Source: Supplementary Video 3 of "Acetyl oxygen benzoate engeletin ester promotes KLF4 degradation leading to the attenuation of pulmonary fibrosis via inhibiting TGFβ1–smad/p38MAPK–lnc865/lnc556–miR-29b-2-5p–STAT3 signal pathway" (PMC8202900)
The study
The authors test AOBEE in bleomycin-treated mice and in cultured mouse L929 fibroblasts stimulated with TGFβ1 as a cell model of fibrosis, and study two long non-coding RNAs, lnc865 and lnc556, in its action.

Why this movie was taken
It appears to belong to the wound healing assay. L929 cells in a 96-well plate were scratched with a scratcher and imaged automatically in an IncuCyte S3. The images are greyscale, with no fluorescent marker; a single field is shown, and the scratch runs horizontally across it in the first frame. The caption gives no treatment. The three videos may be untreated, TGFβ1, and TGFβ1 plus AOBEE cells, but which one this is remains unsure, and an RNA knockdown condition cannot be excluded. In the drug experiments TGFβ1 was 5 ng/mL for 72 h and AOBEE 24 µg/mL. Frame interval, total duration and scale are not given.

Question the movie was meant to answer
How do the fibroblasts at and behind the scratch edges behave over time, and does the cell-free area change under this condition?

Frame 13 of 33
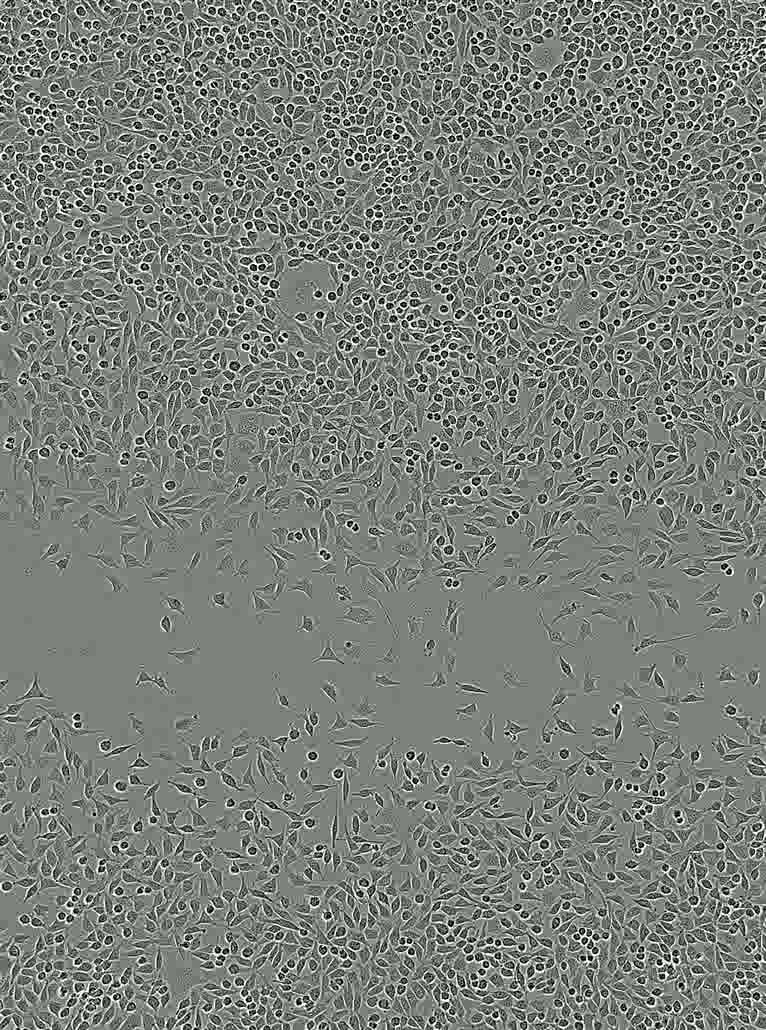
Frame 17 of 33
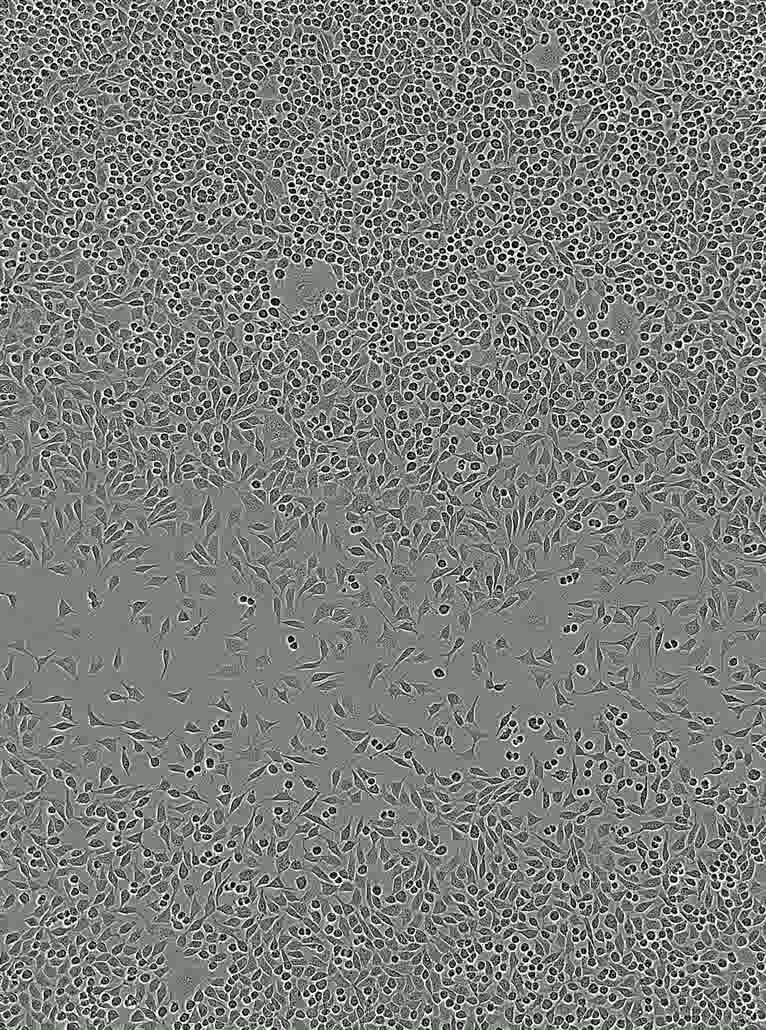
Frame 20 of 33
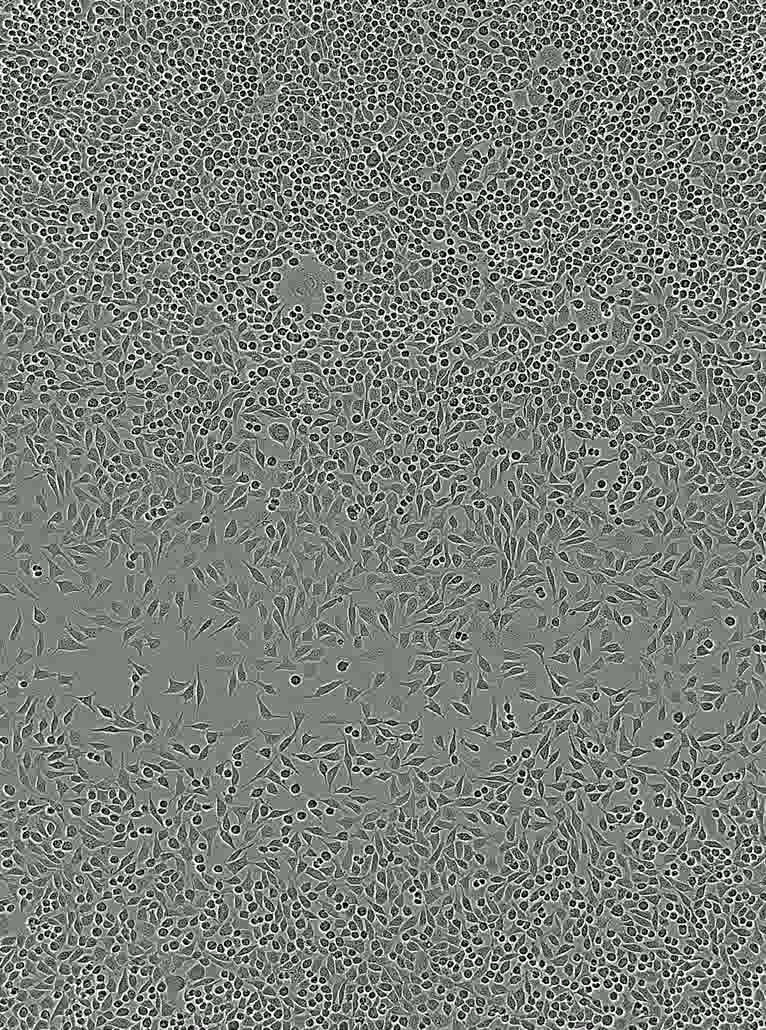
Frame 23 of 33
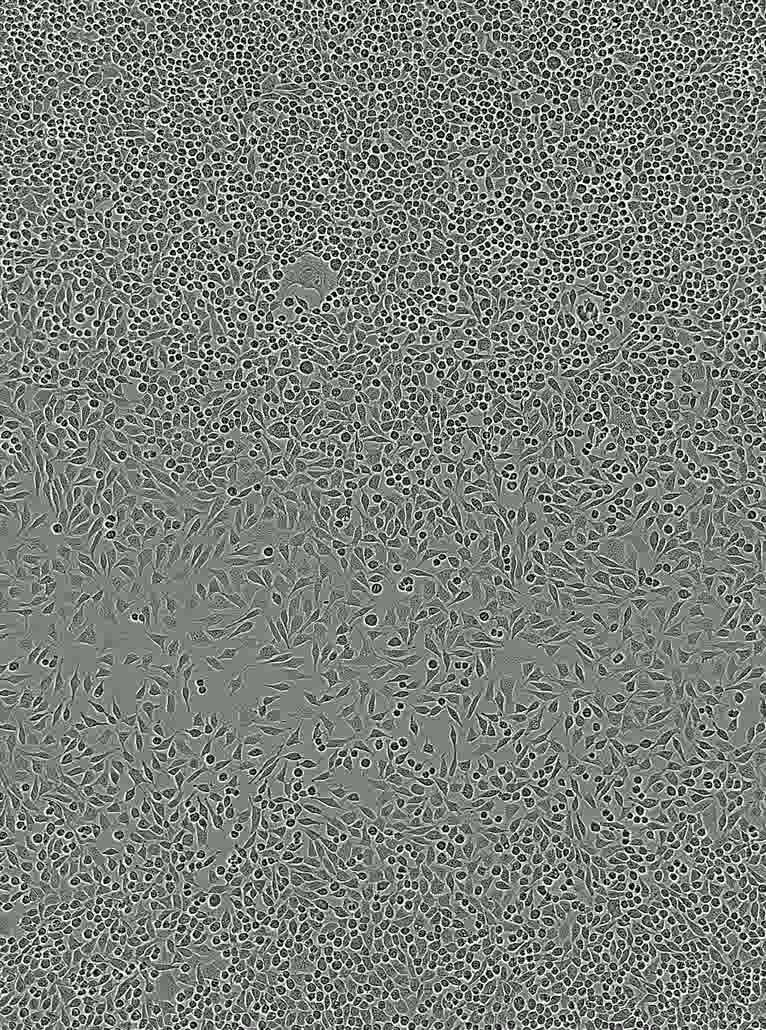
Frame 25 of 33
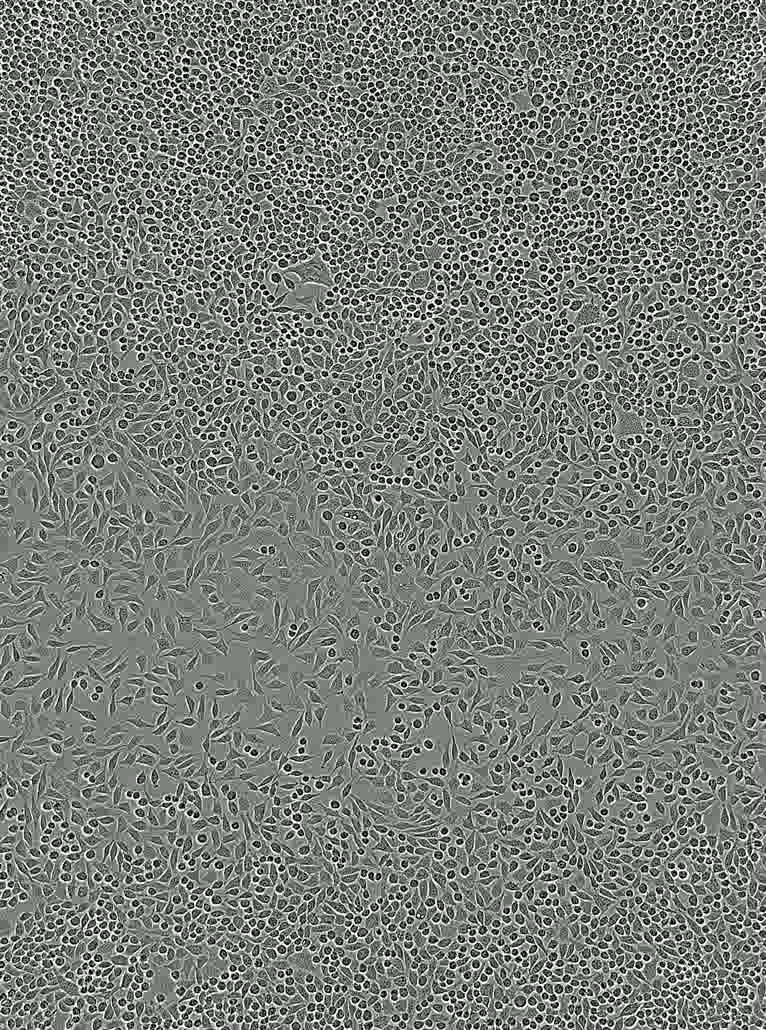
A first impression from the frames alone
A giant flat cell rounds and leaves two daughters that are still giant. Seen: a smooth, flat patch draws up into one very large round cell (frame 18), is two large touching bodies (frame 19), then two flat oversized cells (frame 20). Known: polyploid cells can divide in a bipolar way. Inference: this giant was cycling rather than senescent, and its size, perhaps its ploidy, is inherited. That would make giants a self-maintaining subpopulation in this fibroblast line.

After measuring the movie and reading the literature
A giant fibroblast splits into two large daughters
One giant mouse fibroblast rounds up and splits into two daughters about four times the usual outline area, but it is the only clean two-way split among eight giant or enlarged cells seen to round in that movie, so the idea that giants maintain themselves is not supported.

What could not be tested comes first. The movie has no DNA or membrane marker, and neither daughter is followed through another cycle. Ploidy, its inheritance, and the idea of a self-maintaining giant subpopulation are therefore untested, and the fates of the other giants speak against the last.

The event itself is real, once. Low in the sheet and left of centre, a very large flat fibroblast with a stippled, nucleus-like centre sits still for seventeen frames. In frame 18 it draws up into one body of 412 px2. In frame 19 two touching bodies of 205 and 191 px2 take its place, and in frames 20-21 both flatten and part. Of 599 ordinary compact cells traced similarly, the medians were 50-52 px2 and the largest 120; bodies in 63 touching pairs had median 51 and maximum 70. The daughters are about four times that size. Drift is at most 0.6 px around the event and no frame is repeated there. One ratio does not fit neatly: ordinary pairs have twice the area of single cells, the giant pair about the same area as its mother. Those pairs were not verified as daughters and the mother was not fully rounded, so I give it little weight.

A two-way division with cytokinesis is the best reading. A raised chromosome number is inferred from size.

In the same well, eight giant or enlarged cells were seen to round, including this one. One split cleanly in two; one gave three or four bodies; two became lobed and were one large cell again; two broke up; two were still round at the end. These were classed by eye. A cell with vesicles that rounded and respread was excluded, and would make it one of nine. Failed separation could keep producing giants without inheritance, which is also an inference.

No clean two-way giant division was found in the other two movies (0 of 2). In Video 2, probably untreated, a giant becomes a cluster of small bodies; Video 1 has one unresolved candidate. One field per condition allows no treatment comparison.

The paper reports closure and growth, not giants. Its Fig. 2E identifies this movie as most likely the TGFβ1 well; Figs 4, 5 and 6 add nothing on this.

The biology is known. Large polyploid human cells after Aurora B inhibition show the same fates, and fused mouse fibroblasts that divide two ways stay tetraploid. What remains new is one L929 example without a drug aimed at mitosis. DNA staining and longer tracking of the daughters would decide the rest.

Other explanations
1) Unrelated neighbours meeting: under 4%; the large body disappears as the pair appears at its site, with no other large cell beside it in frames 16-18. 2) A multinucleate giant splitting or reducing its ploidy without ordinary mitosis: about 5%; near-equal bodies and quick rounding argue against, nuclei unresolved. 3) A large cell that is not polyploid: about 20%; not excludable without DNA content. 4) An empty gap rather than a cell: rejected for frames 1-17 by the stippled centre and by the body it draws into. 5) Caused by TGFβ1: untestable, one field per condition. For the presence of giants, failed separation (2 of 8 by eye) is a simpler source than inheritance; inferred, not tested.

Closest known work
Nearest opened: PMC11711630 (passages read): polyploid C33A and CaSki cells after Aurora B inhibition, by time-lapse; about 40% two-way divisions from a small fraction of large cells dividing repeatedly, about 40% failures, some multipolar divisions and death, prolonged mitosis, no long-term proliferation. Same range of fates; differs in human cells and drug induction. Also opened in passages: PMC3248137, fused mouse 3T3 fibroblasts, most dividing multipolarly and rare two-way dividers staying tetraploid, which already shows inherited ploidy in mouse fibroblasts; PMC7250578, new tetraploid DLD-1/RPE-1 cells, 20-30% two-way anaphases and incomplete cytokinesis; PMC3730083, proliferating tetraploid human fibroblasts; PMC9957731, giant cells in organoids; PMC10380821, review stating tumour lines typically contain giants. PMC6721694 and PMC4089188 seen as abstracts only. No L929 report found in titles or abstracts. Left as new: one such division in L929 cells with no drug aimed at mitosis.

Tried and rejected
Low-variance segmentation of spread areas split the mother and missed the daughters, so no spread areas are given. A patch count across movies returned nothing for the other two and is not used. Contour at (586,345) wrapped several cells and is dropped. First ring search was dominated by neighbours' halos; checks lost their printed lists and did not show Video 2, so only their pictures are used; Video 2 was rerun, and candidates at (145,370) and (684,31) were ordinary small cells. A cell with bright vesicles at (344,516), frames 20-23, rounds and spreads again without dividing; it is left out of the eight because it was an ordinary-sized spread cell, and including it would make the count 1 of 9. Paired-cell control was not clean.

